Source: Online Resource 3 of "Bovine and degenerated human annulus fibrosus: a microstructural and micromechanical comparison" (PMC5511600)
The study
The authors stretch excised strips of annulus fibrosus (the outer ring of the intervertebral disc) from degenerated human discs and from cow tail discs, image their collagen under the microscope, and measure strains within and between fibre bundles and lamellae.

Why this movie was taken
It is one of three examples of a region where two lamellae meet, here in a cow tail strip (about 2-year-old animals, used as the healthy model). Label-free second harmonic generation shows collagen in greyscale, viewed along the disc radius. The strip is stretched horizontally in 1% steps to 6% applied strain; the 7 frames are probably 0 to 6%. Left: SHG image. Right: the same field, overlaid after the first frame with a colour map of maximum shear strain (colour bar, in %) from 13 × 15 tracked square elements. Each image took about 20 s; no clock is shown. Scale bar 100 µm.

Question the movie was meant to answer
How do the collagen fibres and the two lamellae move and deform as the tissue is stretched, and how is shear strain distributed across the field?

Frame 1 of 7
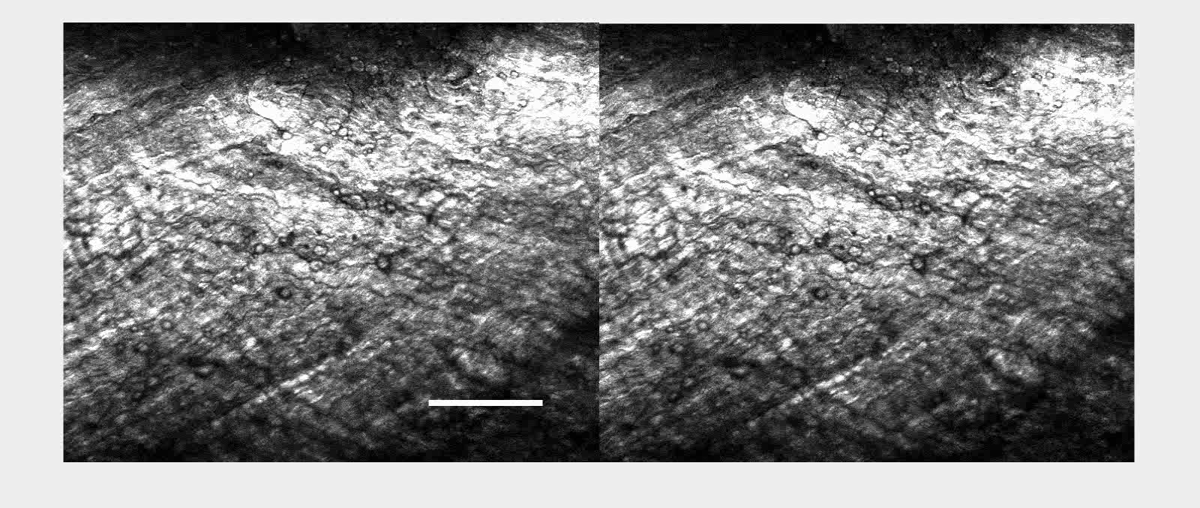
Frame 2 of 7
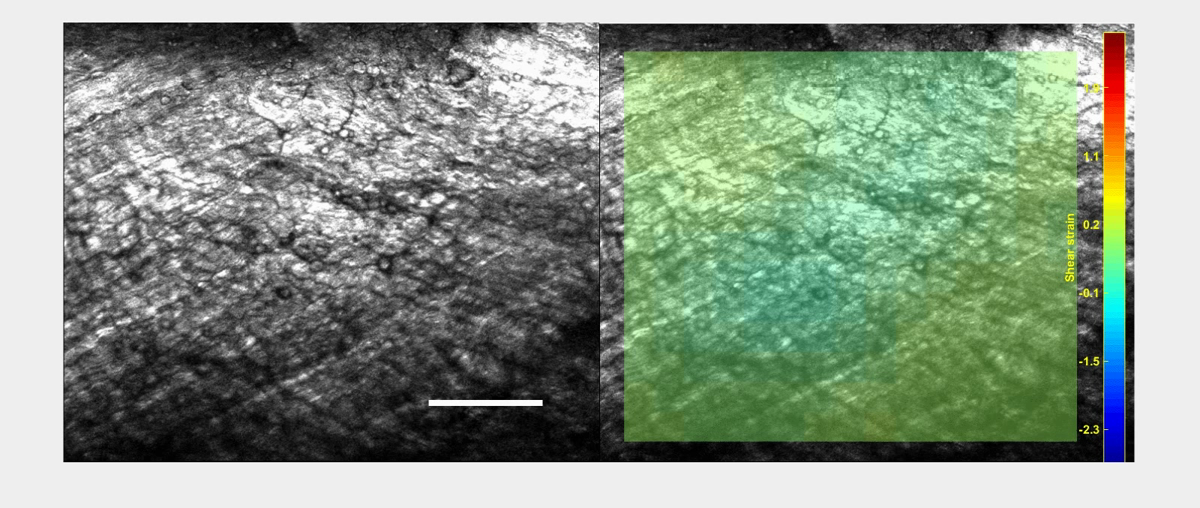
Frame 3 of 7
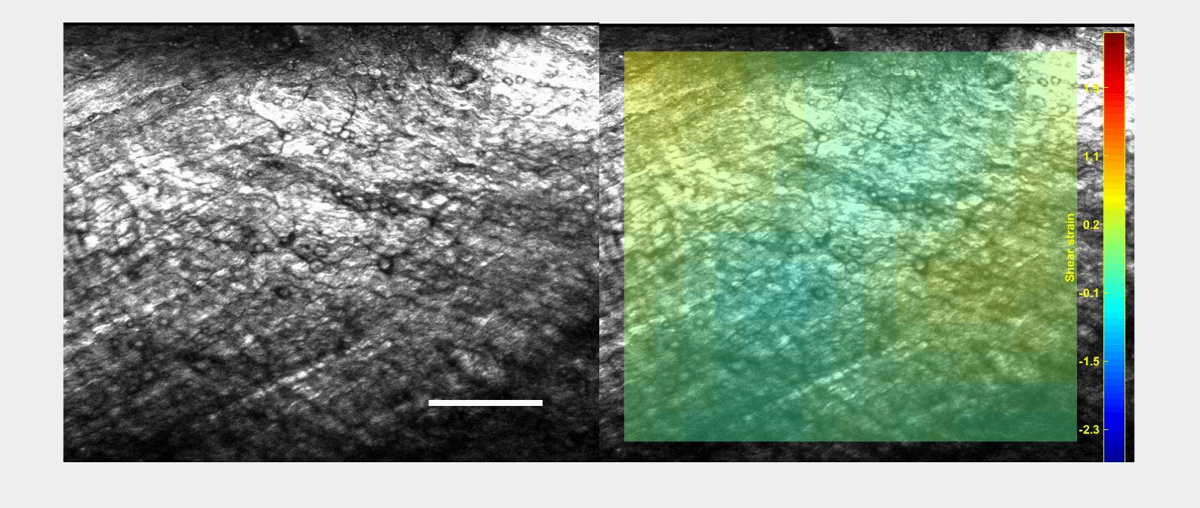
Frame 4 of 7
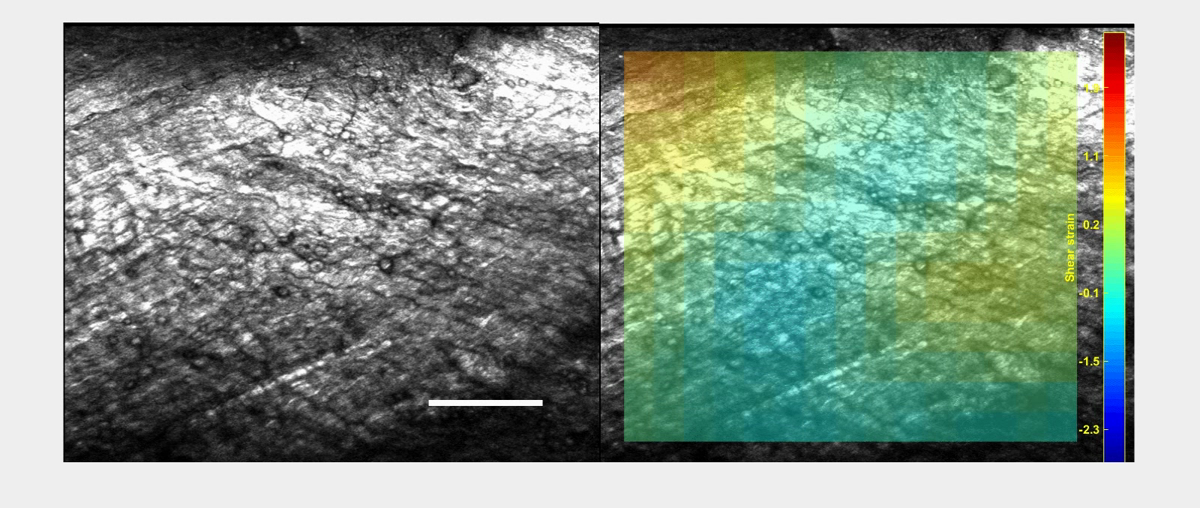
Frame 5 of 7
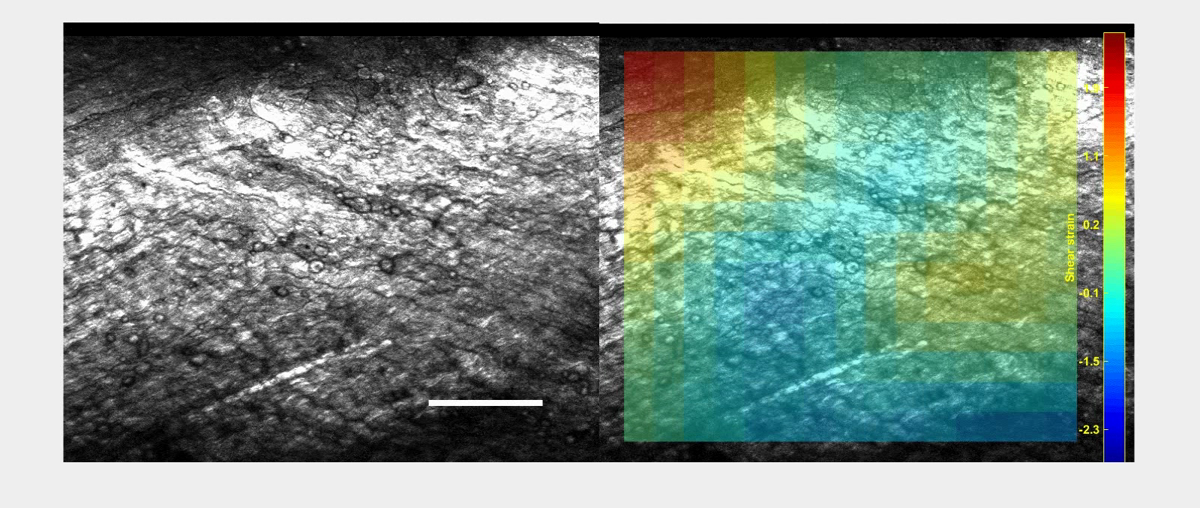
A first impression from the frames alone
Neighbouring lamellae narrow by very different amounts without a visible slip line. By the notes' measurements, the rising lamella narrows about 11% and the descending one about 5% at the same lengthening. If the layers meet side by side along a boundary roughly parallel to the load, each can narrow independently with no slip, so the lack of a shear band would not by itself prove strong interlamellar bonding. If they overlap in depth, the mismatch must be absorbed by shear through the thickness, which this projection hardly samples. The two readings give opposite conclusions about coupling.

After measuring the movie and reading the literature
Adjoining disc layers narrow unequally without visible slip
When one strip of cow-tail disc is stretched, the lower collagen zone narrows about twice as much as the zone above it over most of the field, with no measurable sliding between them, a mismatch that could be accommodated without slip and so tells little about how strongly the layers are bonded.

Limits first. Nothing here is resolved in depth, so the test that would separate side-by-side contact from overlap cannot be run. The angle of the seam, on which the no-slip argument rests, is not settled: a fit assuming continuity gives 6° to the load (0-12°), one without that assumption prefers -26° with nearly equal error, and breaks traced column by column suggest about +25°.

What is seen: the lower-left rising bundle lengthens 6.4 % and narrows 11.2 % by the last frame, while the descending core lengthens 5.9 % and narrows 5.4 %; the gap grows at every step. A direct match of first and last frames agrees, at -12.3 and -5.5 %, and synthetic stretches behave as they should. The lower zone narrows 1.8-2.2 times as much as the upper in 7 of 10 bands, and 1.0-1.4 times in the three on the right.

It is not a rule for whole lamellae. Of four regions with rising fibres, only one narrows about 11 %; the others narrow 4 to 7.5 %. Lengthening is similar in the regional averages but differs by up to 4 points within bands. Narrowing follows position better than fibre angle, so fibre reorientation as the cause is untested.

No slip was found: over 209 trial lines in the left and centre the largest offset is 1.1 px, about 1 µm. One estimate did give a small non-zero offset, -0.8±0.3 px. A 6 px synthetic slip is easily seen. Tissue can stay continuous with such a mismatch if the seam runs near the load, so the first reader is right that a missing slip line does not prove strong bonding. That the two readings give 'opposite conclusions about coupling' goes too far, since neither measures it. Steady fine contrast argues against tilt or focus as the cause.

Of the two other movies, the cow sample shows a larger contrast at an inclined junction with concentrated strain and the human sample a weak one; the slip-free, near-parallel version repeats in neither.

The paper reports smooth shear and no sliding, and its pooled plots give no transverse strain by lamella. Its map, labelled maximum shear, matches signed x-y shear in 3 of 3 movies, which would hide unequal narrowing. Annulus narrowing more than it lengthens is known in bulk. What remains new is a local, roughly twofold difference in one specimen. Z-stacks at each step, over seams at several angles, would settle it.

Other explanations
1. Strip-scale gradient or local boundary conditions rather than lamella identity (about 25 %). For: position predicts eyy better than angle; 3 of 10 bands and 3 of 4 rising regions do not show the full effect. Against: two-slope column fits beat one affine field (SSE ratio 0.12-0.26), though a smooth curved gradient would also do so.
2. Overlap in depth with through-thickness shear (about 17 %). For: one image plane, no z-stack, and the paper calls the region interdigitated. Against: both orientations lie within a 7.2 µm depth of field, so the overlap sampled is thin. Cannot be tested here.
3. Tilt or focus change (about 6 %). For: the upper-left corner fades from mean 111 to 40. Against: both measured zones keep fine contrast (1.23 to 1.14; 0.96 to 0.94) and warped correlation 0.88 and 0.79; about 20° tilt from flat, some 30 µm in depth, would be needed (inference).
4. Tracking error or relaxation during the scan (about 2 %). Against: synthetic controls, direct match, stepwise growth, and dependence on x.

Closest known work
Nearest: PMC5511600 (source, opened): same movie, smooth shear and no sliding. Left as new: the roughly twofold local difference in narrowing, and that the plotted map cannot show it.
PMC7653951 (opened at passages): annulus model fitted to published uniaxial data, axial Poisson ratio above 1 and fairly constant across four disc regions. Same: narrowing exceeds lengthening. Differs: bulk, not layer by layer.
PMC8941416 (opened at passages): in skin, Poisson ratio depends on collagen orientation. Same kind of mechanism; no adjoining layers.
PMC4455908 (opened at passages): interlamellar stiffness in sheep annulus under radial load. Different loading.
Vergari 2016, Baldit 2014 and Bruehlmann 2004 are cited there but were not opened, so they may contain layer-level transverse strains.

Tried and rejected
Lower-right narrowing of -7.4 % was inflated by the burned-in scale bar; masked it is -5.9 %. Fibre angle as sole determinant. Focus loss in the two measured zones. The overlay as true maximum shear. A slip line above about 1 px at x 45-325. My earlier claim that the seam is fixed at 6° and that lengthening matches exactly across it: withdrawn, because it depends on assuming continuity. Two scripts failed and were rerun.

